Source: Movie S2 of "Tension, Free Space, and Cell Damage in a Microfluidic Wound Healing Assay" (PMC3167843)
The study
The authors grow confluent sheets of mouse mammary epithelial cells in a microfluidic channel and use side-by-side laminar streams to expose only part of the sheet to trypsin, an enzyme used to detach cells. This makes a model wound without scraping. They ask how free space, without abrasive damage, affects the sheet.

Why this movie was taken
It films two sheets during the trypsin treatment itself. Brightfield, no fluorescent marker. Two panels side by side: left, intermediate cell density; right, high cell density (the related text gives about 2000 and 3000 cells per square mm). The related figure has trypsin (0.05%) in the left lane and culture medium in the neighbouring lane, so the trypsin side is probably the left of each panel; the movie caption does not say so. Streams run side by side along the channel. The printed clock runs from 0 to 150 s over 16 frames (about 10 s apart if evenly spaced). Scale bar 100 µm.

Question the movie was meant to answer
What do the cells on and beside the trypsin-treated side do during treatment, and does this depend on cell density?

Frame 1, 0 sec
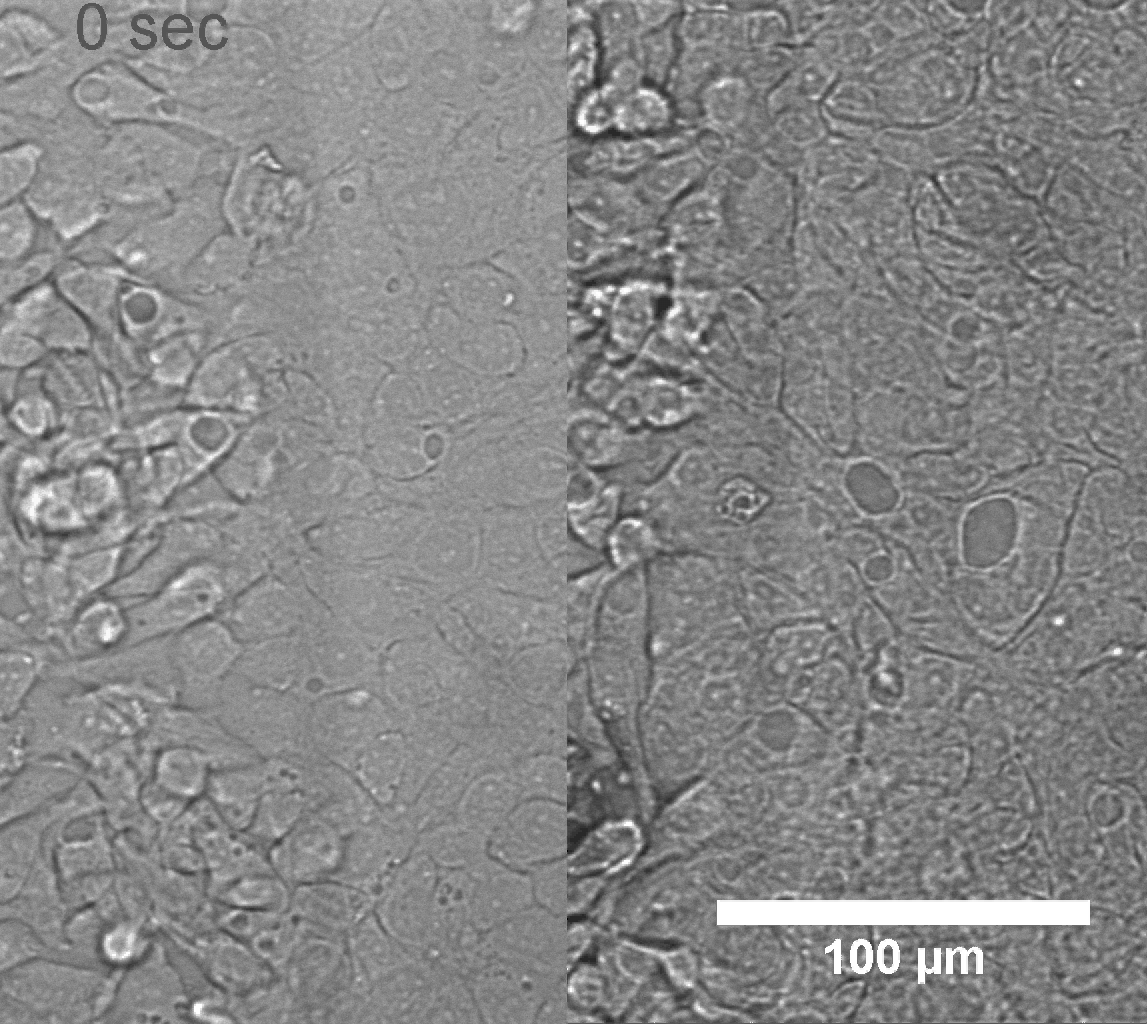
Mammary epithelial cells form a sheet by two sets of attachments: cadherin junctions, which tie each cell's contractile actomyosin to its neighbours', and integrins, which anchor it to the matrix on the channel floor. Each cell pulls on both, so a confluent sheet is a pre-tensioned layer in which the forces balance. Trypsin cleaves the extracellular parts of these adhesion proteins and the matrix beneath them. Confining it to one stream should therefore release cells on one side while their neighbours stay attached, testing how the intact part responds when that balance is lost, and whether crowding matters.

Digestion seems to be under way already at clock zero. In the intermediate-density sheet, cells on the probable trypsin side have drawn up into thicker, bright-edged bodies, some nearly round, with gaps between them and taut, tapering processes still tethering them. Beyond a fairly sharp boundary running along the channel, cells remain so flat and closely joined that their borders barely show, as expected under medium alone. In the denser sheet, rounded cells occupy only a narrow strip at the same edge, and the rest is continuous, with large smooth inclusions that are probably fluid-filled vacuoles. The strip's width may reflect framing or treatment time, so density cannot yet be credited.

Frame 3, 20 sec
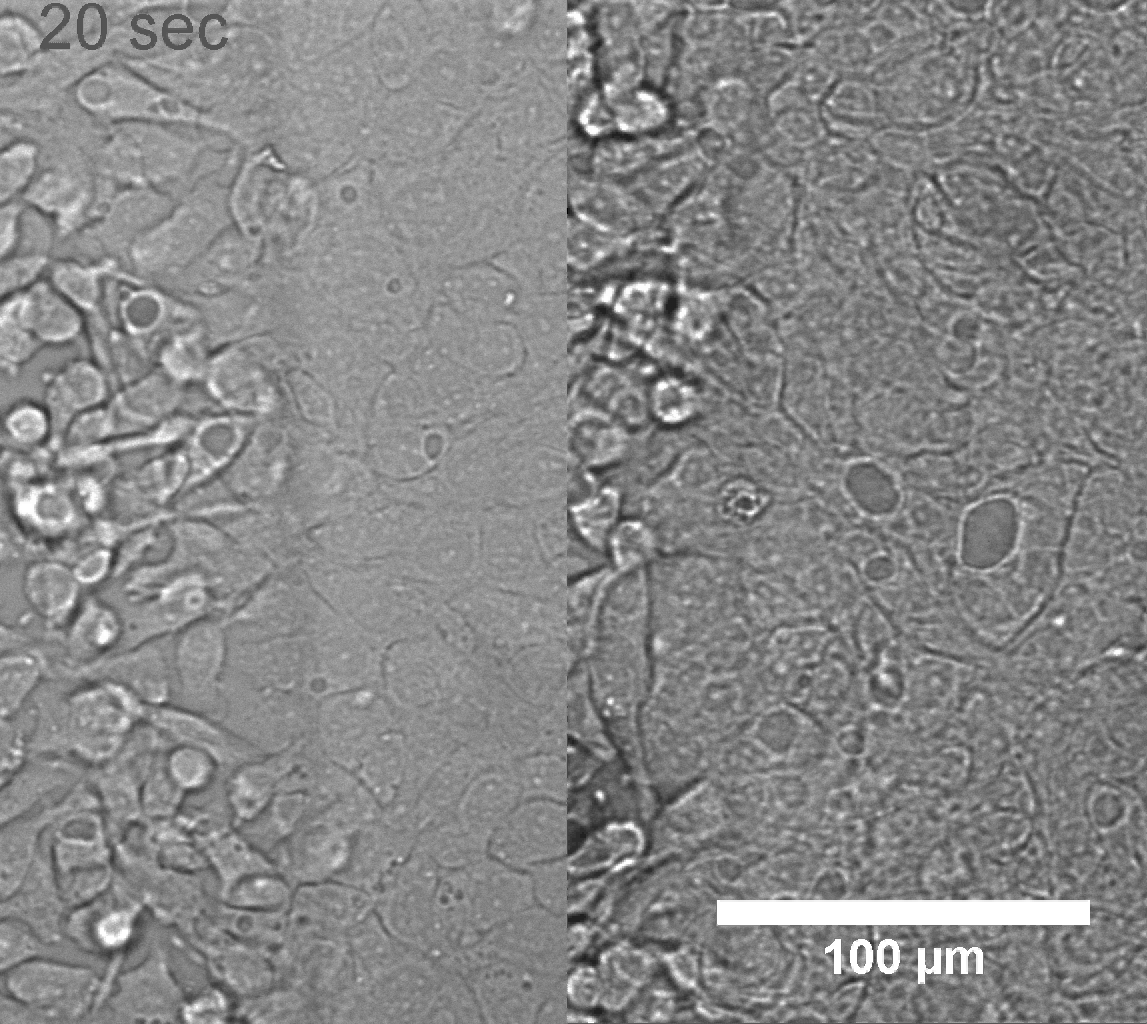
In the intermediate-density sheet, digestion is now breaking cell-cell contacts faster than it frees whole cells. On the probable trypsin side, broad cells have drawn into compact or round bodies within 20 seconds, and bare floor opens between them. Thinning strands still tether several of them. Rounding this fast is probably stored tension recoiling, as cortical actomyosin contracts once adhesions fail, rather than crawling; trypsin rounds isolated fibroblasts over similar tens of seconds (PMC4157833).

The pull also reaches cells that are still joined. At the boundary, a vacuolated cell trailing a taut strand has moved about 3 µm toward the medium side, and the flat layer just beyond has shifted about 1 µm the same way. The shift fades over the next few tens of micrometres, and a vacuole deeper in the sheet stays put. A graded shift like this suggests the attached neighbours are shortening and pulling these cells in as their support on the trypsin side weakens, although each boundary cell may also be recoiling toward its own surviving adhesions.

In the dense sheet, one cell in the narrow strip has rounded up, while the rest holds still. The slower response could reflect tighter packing, but a different stage of treatment remains equally possible.

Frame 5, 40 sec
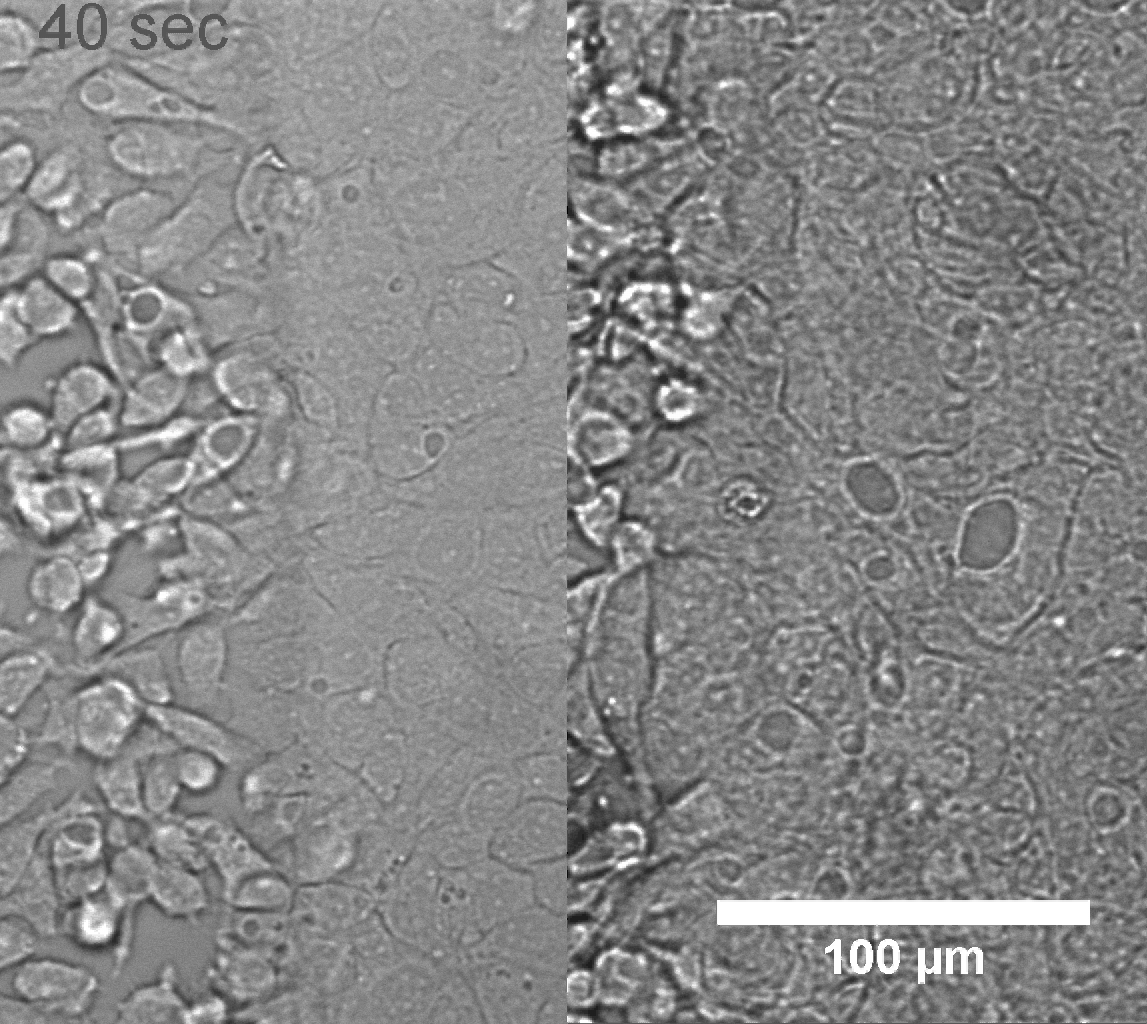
In the intermediate-density sheet, loss of cell-cell contact is now turning the probable trypsin side into separate cells, which still hold to the floor. A broad patch near its lower end resolves into distinct oval cells as bare floor opens beside it, so junctions are failing before anchorage. I see no clear detachment, and the stream is not sweeping the rounded cells away.

Cells at the boundary keep shifting toward the medium side, the vacuolated cell by about 2-3 µm. The flat layer just beyond follows by a further 0.7 µm, less than in the first 20 seconds, and farther in it barely moves. The attached layer is therefore still shortening toward the medium side, but more slowly, as if its released tension were running out or being taken up by its hold on the floor. Recoil of single boundary cells toward their own adhesions probably adds to this, but cannot alone explain movement of joined cells behind them.

In the dense sheet, a few edge cells become rounder and brighter, while the vacuoles and most of the layer hold still. Close packing and surviving junctions may be limiting recoil there, but unequal trypsin exposure is not excluded.

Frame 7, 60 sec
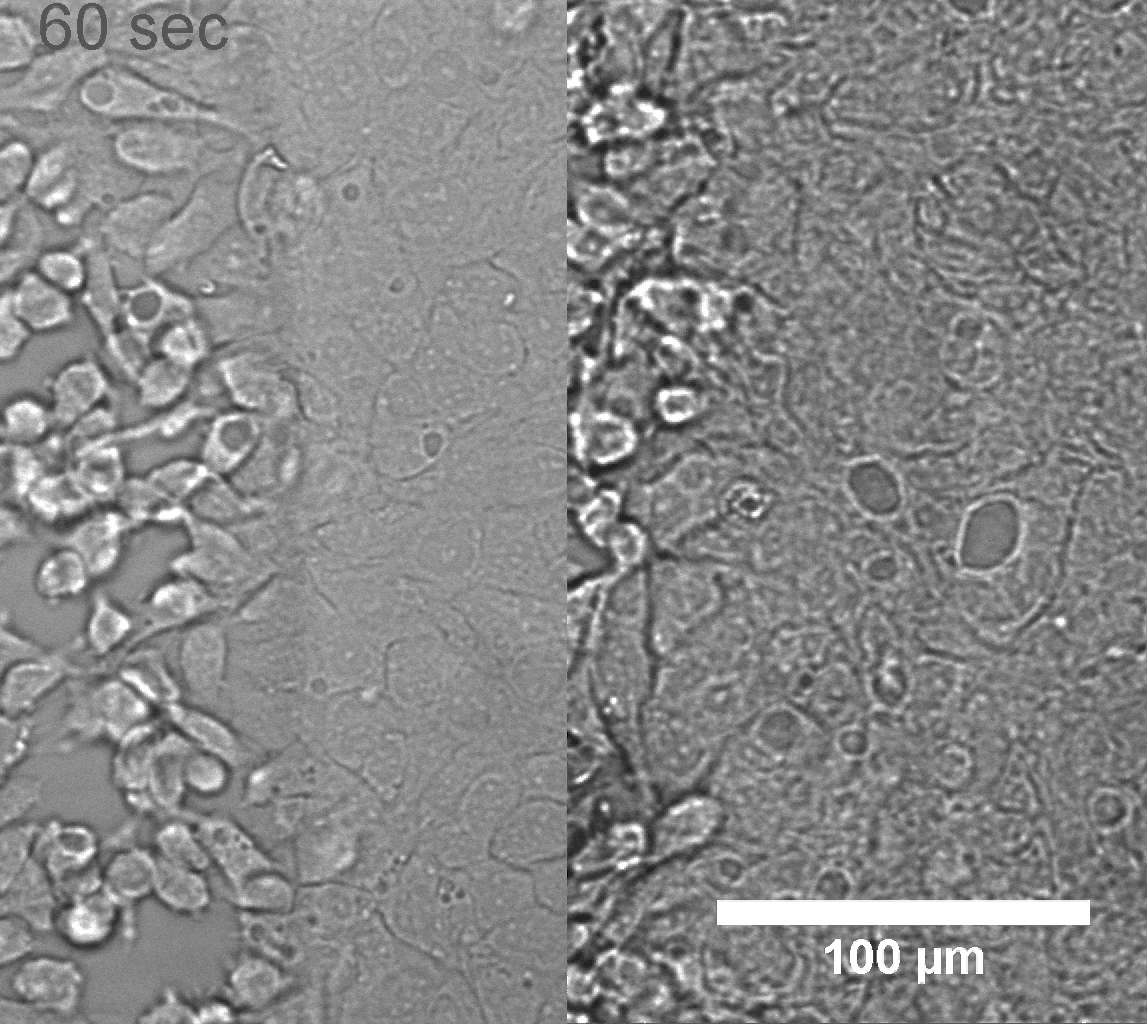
In the intermediate-density sheet, the released cells are now gathering into small clumps, because the few contacts that survive concentrate their contraction. Near the lower end, several oval cells tighten into one cluster and another cell at the gap's edge rounds up, leaving more bare floor. Away from the boundary, cells shift in different directions, some toward the medium side and others away from it. This argues against flow pushing them and fits each cell recoiling toward its remaining attachments. The vacuolated cell at the boundary still moves about 2 µm toward the medium side, now shorter and rounder, while the flat layer beyond it has almost stopped, moving about 0.2 µm. Near the upper end, several cells remain spread, so release is uneven along the edge.

The dense sheet is starting to yield. Mostly in the last 10 seconds, a flat cell near the lower edge rounds into a thick oval, some borders just inside the strip look clearer, and the broad joined layer shifts about half a micrometre toward the medium side. That shift fades with depth and is about 0.4 µm at the deep vacuole, so the layer is shortening rather than drifting as a block. Its hold on the trypsin side has probably just begun to fail, and the load is reaching cells that still look intact.

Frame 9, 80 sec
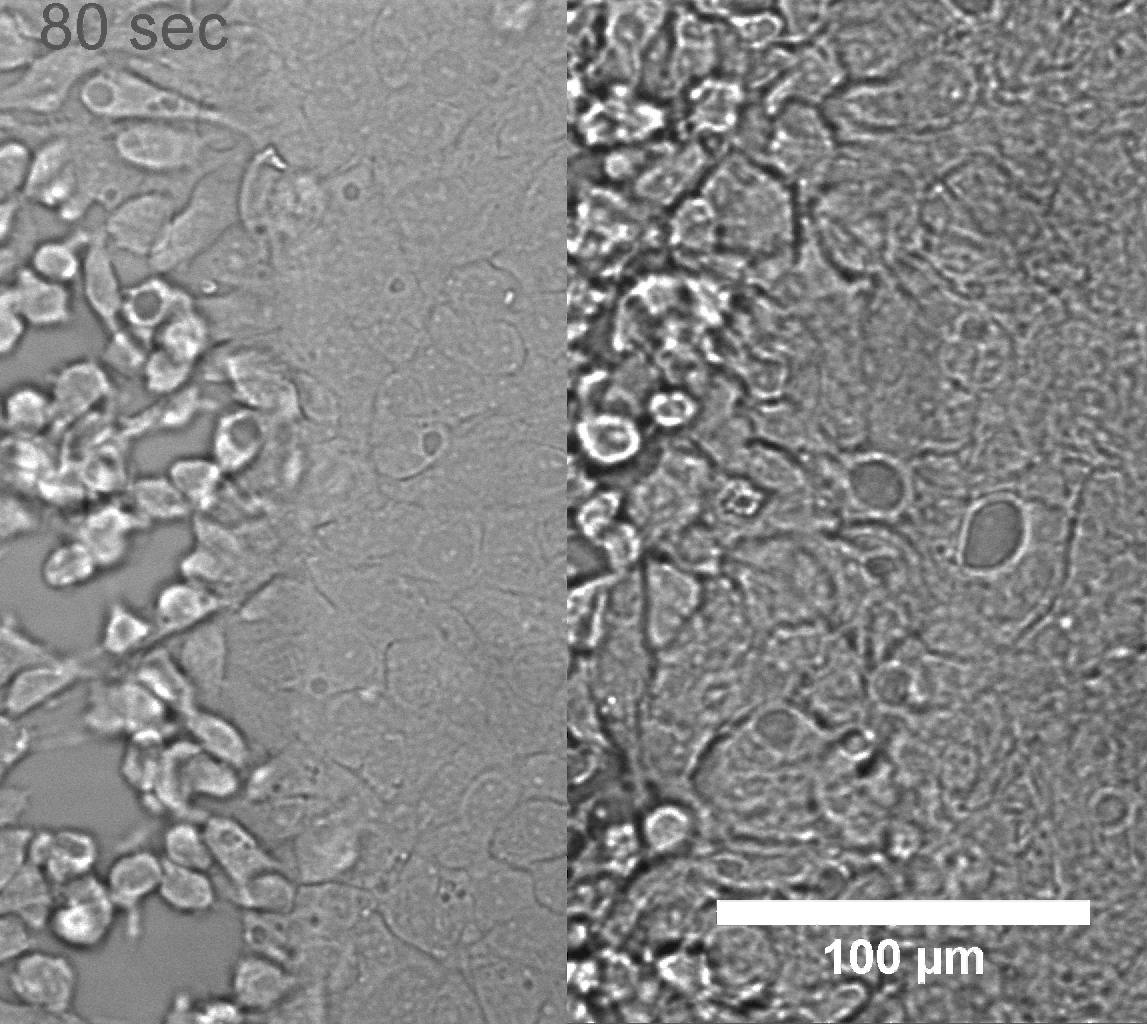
The dense sheet is now coming apart too, and the part that stays joined recoils away from the part that loosens. Over the last 20 seconds, cells several rows inside the former strip have drawn in from one another, and dark borders now outline broad polygonal cells that had been seamlessly joined. Cells on the trypsin side of this new line mostly move about 1-2 µm toward the trypsin side, including the oval cell near the lower edge, which rounds up and recoils about 6 µm. The attached layer on the other side moves the opposite way: about 1.2 µm near the line, 0.8 µm at the deep vacuole and 0.3 µm at the far side. Opposite, graded movement is what a tensed sheet should do when its junctions fail along a line, and one stream could not push both ways. A vacuole beside the line becomes rounder as it moves about 1 µm, probably because its host cell is no longer being stretched, while the deeper one stays angular. Crowding therefore looks more like a delay than protection, although a later or shifted trypsin stream would also delay it.

In the intermediate-density sheet, recoil continues at the loosened edge. Small clusters tighten, bare floor widens, and a triangular cell moves 4-5 µm toward the medium side, beside a strand pulled straighter. The flat sheet stays intact and nearly still.

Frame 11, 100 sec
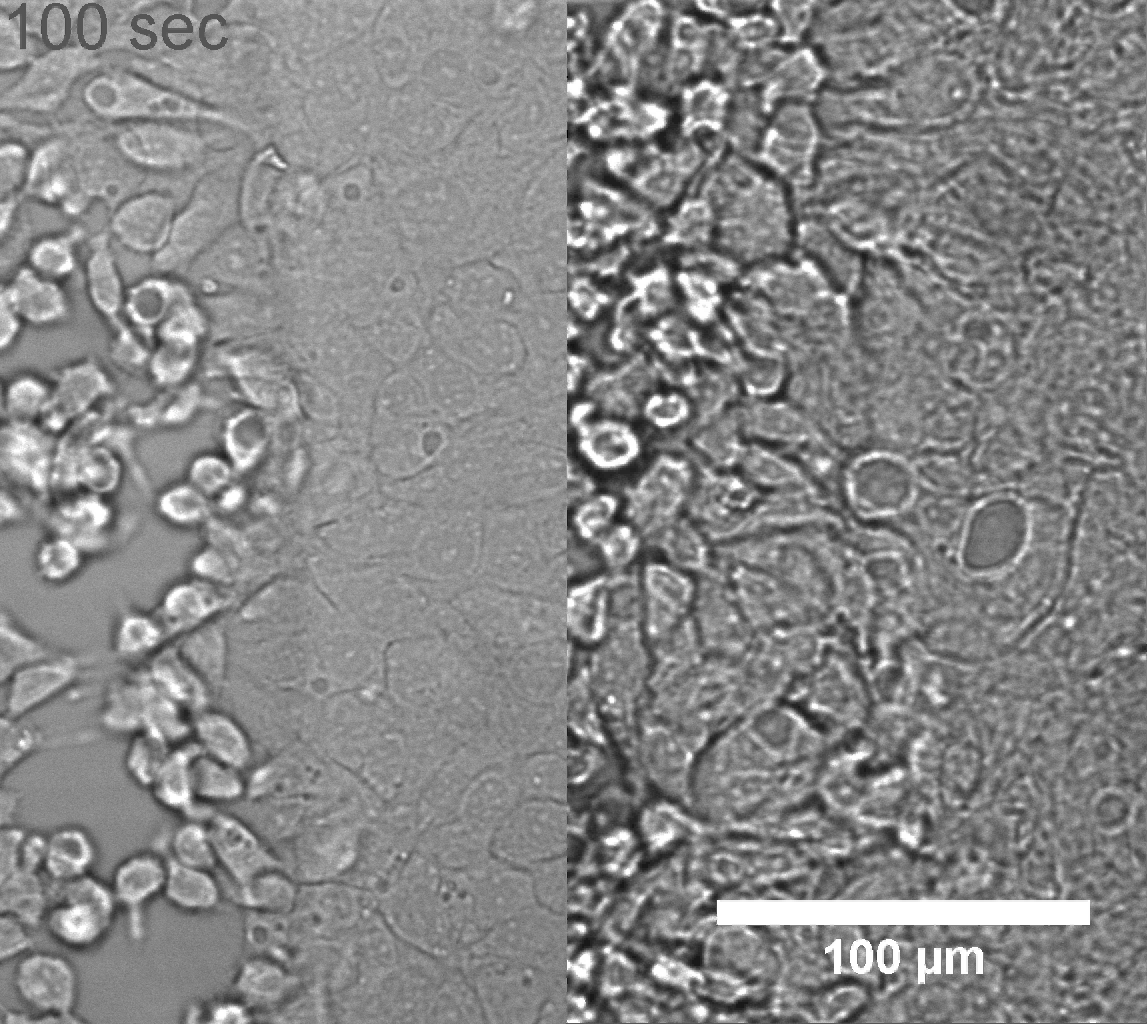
In the intermediate-density sheet, a bridge of cells has snapped, showing that surviving contacts were under tension. Within the first 10 seconds, the last cell-cell link across the gap fails, joining two bare areas. The freed oval cell recoils about 7 µm toward the medium side and its partner rounds up, while the clump on the other side tightens about 5 µm the opposite way. Flow would push both ends one way, so release of a pull they shared fits better. The nearby triangular cell also rounds and moves toward the medium side, but the flat sheet holds still.

In the dense sheet, separation continues as groups of cells, with borders opening farther in, and the opposite recoil on its two sides runs to completion. An upper cell draws back about 4 µm toward the trypsin side. The attached layer moves a further 0.5-0.9 µm toward the medium side near the line and 0.4 µm at the deep vacuole, mostly in the first 10 seconds, then nearly stops. The layer has probably reached a new balance, with its hold on the floor taking up the load that the lost neighbours had carried. Fine lines fan from the new edge into this layer as its two sides part. They are probably retraction fibres or taut folds drawn out by the parting. Advancing trypsin may still be opening the borders, but it would not by itself move joined cells deep in the layer.

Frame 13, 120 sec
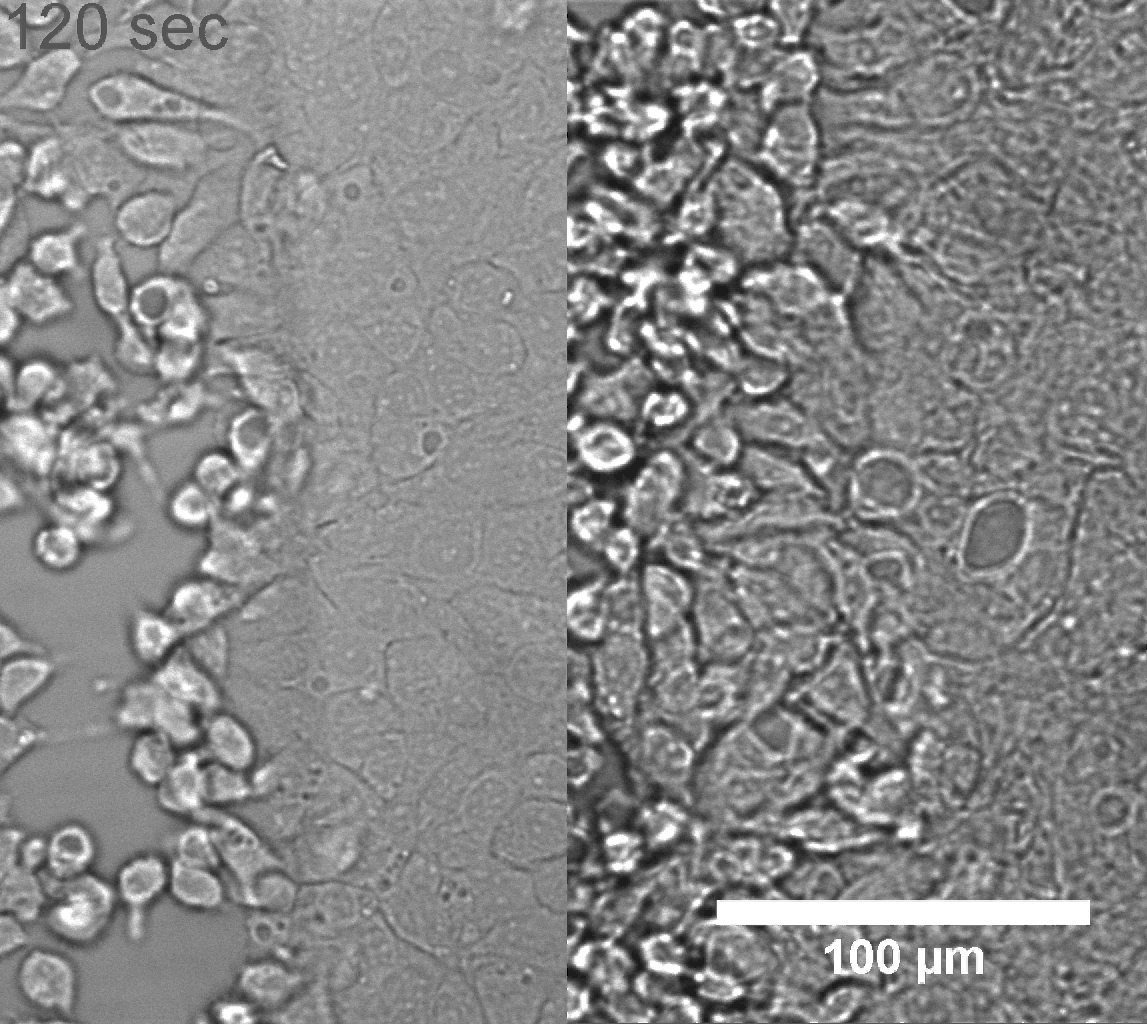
In the intermediate-density sheet, the last fine tethers across the central gap are giving way, and both sides recoil. Mostly in the last 10 seconds, two faint strands joining a triangular cell to the boundary clump disappear. That cell rounds and draws back about 4 µm from the gap, while a rounded cell opposite moves about 4 µm toward the medium side. Opposite recoil again points to stored tension rather than flow. A lower thread still spans the gap, so some thin processes, probably retraction fibres, outlast the broad contacts. Near the upper end, a spread cell also contracts. Vacuoles in the flat sheet hold still, so the recoil seems confined to the loosened edge.

In the dense sheet, digestion is now dividing the loosened groups into individual cells: several polygonal cells become oval or round, and gaps around them darken. The edge of separation has not clearly advanced, however, and the deep vacuole keeps its shape and place. An exposure limit set by the stream could explain this pause better than continuous cell-to-cell spread, but 20 seconds is too short to decide.

